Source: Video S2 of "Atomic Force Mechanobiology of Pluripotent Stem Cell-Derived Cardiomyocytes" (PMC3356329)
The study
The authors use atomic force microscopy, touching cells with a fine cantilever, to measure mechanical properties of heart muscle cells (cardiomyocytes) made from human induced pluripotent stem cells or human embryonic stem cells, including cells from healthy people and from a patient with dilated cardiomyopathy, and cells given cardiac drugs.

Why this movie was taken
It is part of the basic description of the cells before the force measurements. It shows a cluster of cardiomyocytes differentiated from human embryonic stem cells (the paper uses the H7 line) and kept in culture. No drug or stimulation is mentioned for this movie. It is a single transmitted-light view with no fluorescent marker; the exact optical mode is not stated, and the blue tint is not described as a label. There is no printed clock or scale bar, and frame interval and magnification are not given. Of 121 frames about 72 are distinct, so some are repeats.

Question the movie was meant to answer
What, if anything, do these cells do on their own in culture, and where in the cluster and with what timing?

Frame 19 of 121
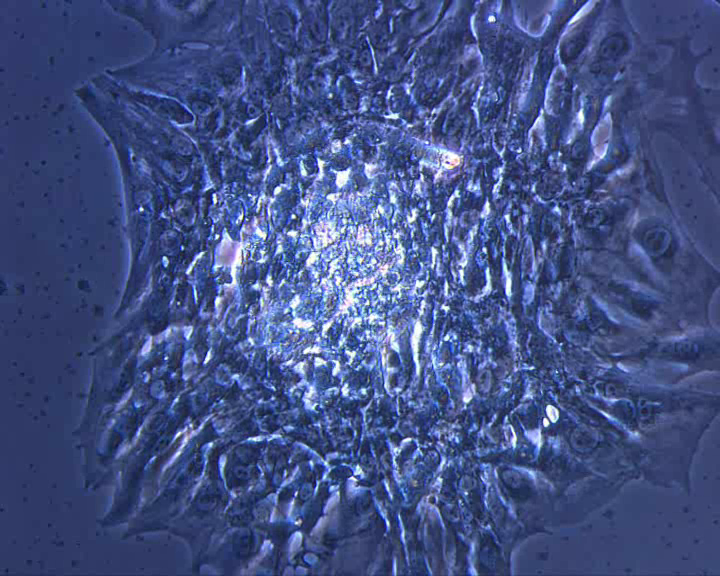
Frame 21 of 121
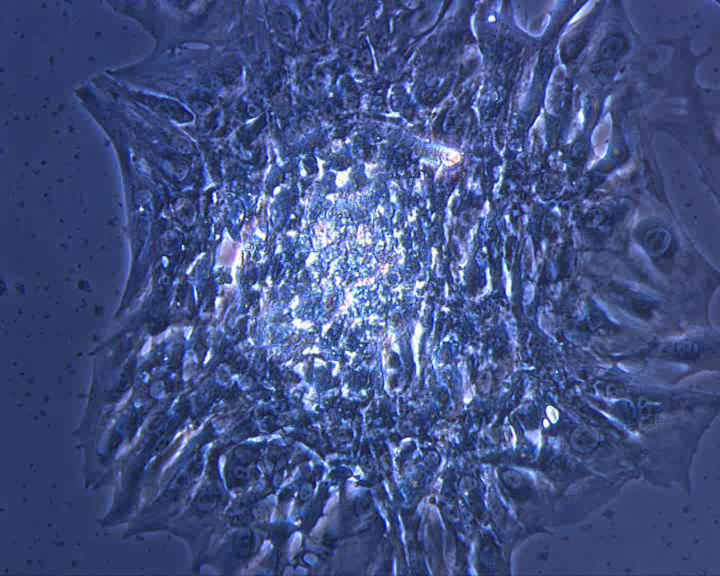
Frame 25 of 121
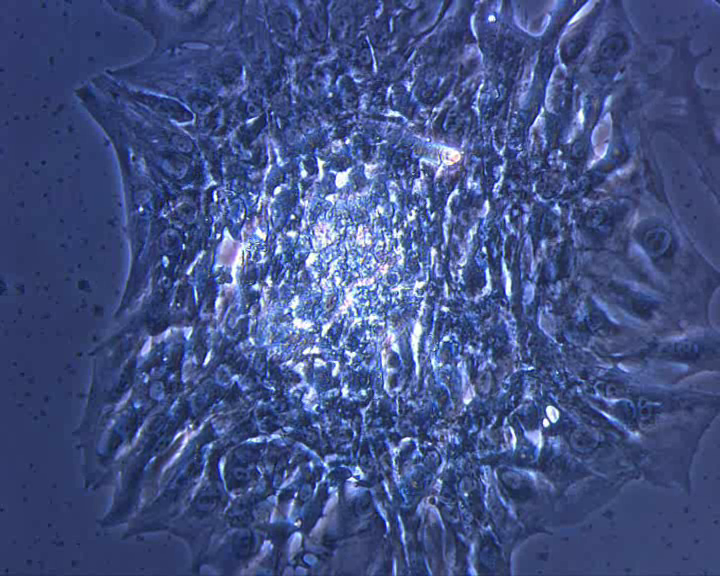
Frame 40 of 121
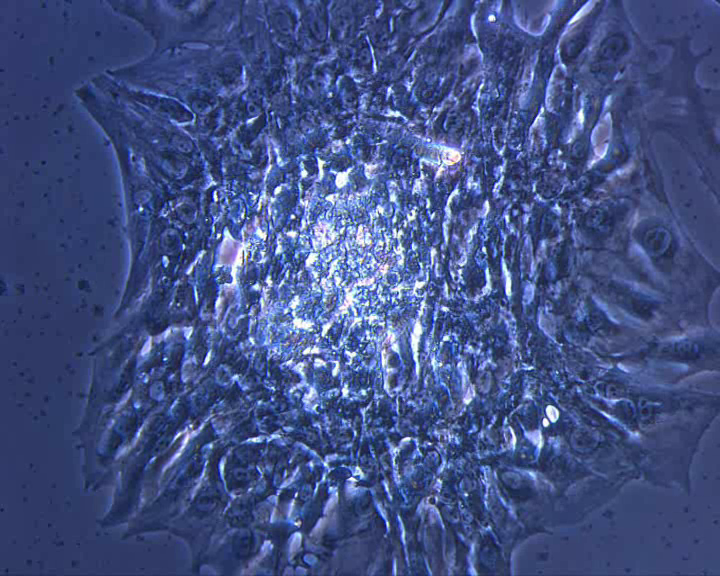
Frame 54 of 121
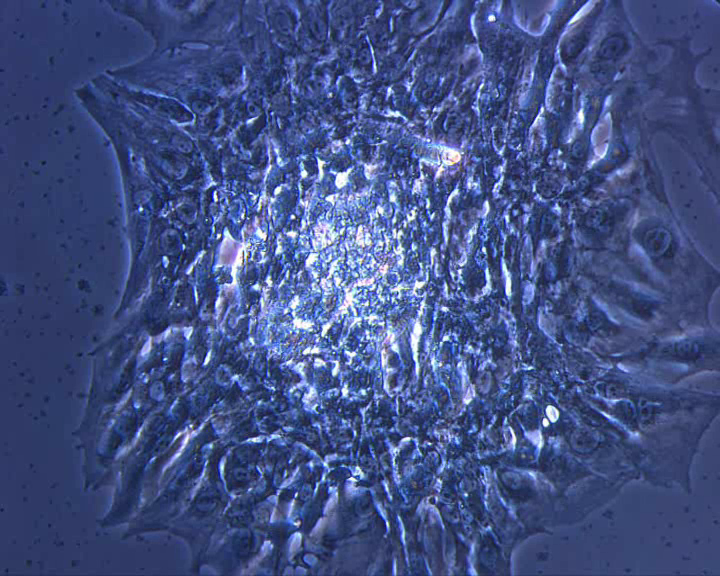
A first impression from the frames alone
The core relaxes first and the tissue around it several frames later, in every beat. Seen: at frames 19, 62 and 107 the core has lost most or all of its shortening, while the bright-tipped border cell is still partly to mostly displaced and the inner skirt is still mostly drawn in. The surroundings let go about three to four frames later. Inference: border cells may be contractile and clear calcium or detach crossbridges later than core cells, which would be a regional difference in cell state within one cluster. Alternatively, a viscous, adherent layer may recoil slowly around a fast elastic core. Motion alone cannot separate these. The order matters for force measurement, because a cantilever on the core and one on the border would report different relaxation times in the same beat. Sheets of other stem cell-derived heart cells are reported to relax from the centre outward (PMC7511828), so the pattern may not be unique.

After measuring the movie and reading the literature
Heart-cell cluster: centre relaxes first, rim later
In all three beats of one stem-cell-derived heart-cell cluster, the thick centre let go first while seven patches around it stayed shortened for roughly 2 to 5 more video frames, and at that moment the centre measured slightly larger than at rest.

The cause cannot be tested here: there is no calcium, voltage or drug record, only motion of one cluster over three beats. What follows separates what is seen from what is inferred.

Seen. The thick core shrinks by about 6% in projected area, and seven separate patches around it also shorten, with stretched tissue between. In 3 of 3 beats the core lets go first: half-relaxation moves outward from about frame 61 in the core to 64-65 at the rim in beat 2, and the pattern is nearly identical between beats (r about 0.98). At frames 19, 62 and 107 the bright-tipped border cell keeps 78, 84 and 51% of its displacement and the west and north skirt 69-100%, while the core has lost about half to all of its own. A southern skirt patch does not fit and follows the core. A synthetic synchronous beat, amplitude matching and block counts argue against tracking and compression artefacts.

The first reader thought motion could not separate active rim cells from slow recoil. Local strain helps. With patches outlined from beat 1 only, 7 of 7 are still shortened in beats 2 and 3 when the core is 0.5-0.7% larger than at rest; the core overshoot occurs in 3 of 3 beats and by a second method. Its size depends on the outline. Shortening actually grows during core release in only 12 of 21 patch-beats, consistently in two patches, so the rim mostly holds rather than contracts further.

Inferred. Linear passive skirts, 1D or 2D with random stiffness, produced neither shortened patches nor core overshoot in 18 settings; late-releasing active skirts gave overshoot in 5 of 10, failing where drag or viscosity was high. Late active tension around an early-relaxing core is therefore favoured, about 75%. Activation begins in the core, but rise lags are smaller than fall lags in all seven patches, so conduction explains only part. Whether calcium, action potential, anchorage or load sets the difference is open: hESC clusters have regions of different action potential duration (PMC4700458), yet monolayers on rigid dishes show tug-of-war with uniform action potentials (PMC9299844). Vertical motion of the core is unmeasured.

The only other movie, Video S1, does not clearly repeat it. The source paper says only that the cells beat, and none of its five figures maps relaxation order. Centre-first relaxation, with a suggested stretched centre, is already published for iPSC sheets (PMC7511828). This is a new example of a known kind, of modest value as a caution for single-point force measurement.

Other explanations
1. Slow passive viscous or adherent layer round a fast core (first reader's alternative). For: delay grows with radius; drag gives a radial lag in the model. Against: 7/7 foci shorten instead of stretching, 4/7 along both axes; overshoot in 3/3 beats; 0 of 18 passive settings reproduce it. Non-linear passive behaviour not tested. About 8% as main cause.
2. Conduction or activation delay from core to border. For: the core starts first (frames 10, 54) and half-rise is later in 7/7 foci by 0.2-2.5 frames. Against: fall delays are larger than rise delays in 7/7 foci and 3/3 beats (W 3.7-4.1 against 0.4-1.6; E2 5.0-5.5 against 0.8-1.7). For S (fall 3.2-3.5, rise 1.6-2.5) it may be half or more. About 12% as the whole cause.
3. Mechanical heterogeneity on a rigid dish with uniform electrical activity (mechanism of PMC9299844): a sub-version of the best explanation, not separable here; about 35-40%.
4. Codec, repeat or tracking artefact. Against: flat synthetic control, amplitude matching, two methods, three beats. Under 3%.
5. Out-of-plane motion of the thick core: could make or enlarge the overshoot, cannot make the late skirt motion. Untestable in one focal plane; about 10% for the overshoot alone.

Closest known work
PMC7511828 (opened), nearest: spontaneously beating hiPSC-CM sheets; relaxation wave starts at the geometric centre and spreads to the periphery, contraction starts at multiple sites, authors suggest faster calcium uptake in, and passive stretch of, the centre. Same: centre-first relaxation and a possibly stretched centre. Differs: large flat iPSC sheet on electrodes against one small thick hESC cluster with outgrowth; here contraction also starts in the core. Left as new: only the strain detail, a core above resting size while discrete outer foci are still shortened.
PMC9299844 (opened): hiPSC-CM monolayers on rigid surfaces; neighbouring areas differ in contraction duration despite identical action potentials, and a model has stronger cells stretching neighbours. Same kind of tug-of-war; no centre-to-rim order in the passages read.
PMC4700458 (opened): hESC-CM clusters contain regions of long and short action potential, a possible electrical cause; no mechanics in the passages read.

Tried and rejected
A single reference frame for all beats: contaminated by the frame-76 refresh, replaced by per-beat references. Selection of foci on all beats: replaced by foci from beat 1 tested in beats 2 and 3. Pure activation delay, linear passive skirt in 1D and 2D, amplitude artefact and stale codec blocks: rejected as sole cause. The wording that outer foci in general 'go on shortening' was dropped: 12 of 21 focus-beats, only W and S in 3/3. First S1 traces over large boxes were noise-dominated; smaller regions showed the beat but order did not repeat. No conversion to milliseconds, as no frame interval is given. Searches found nothing closer than PMC7511828 and PMC9299844.

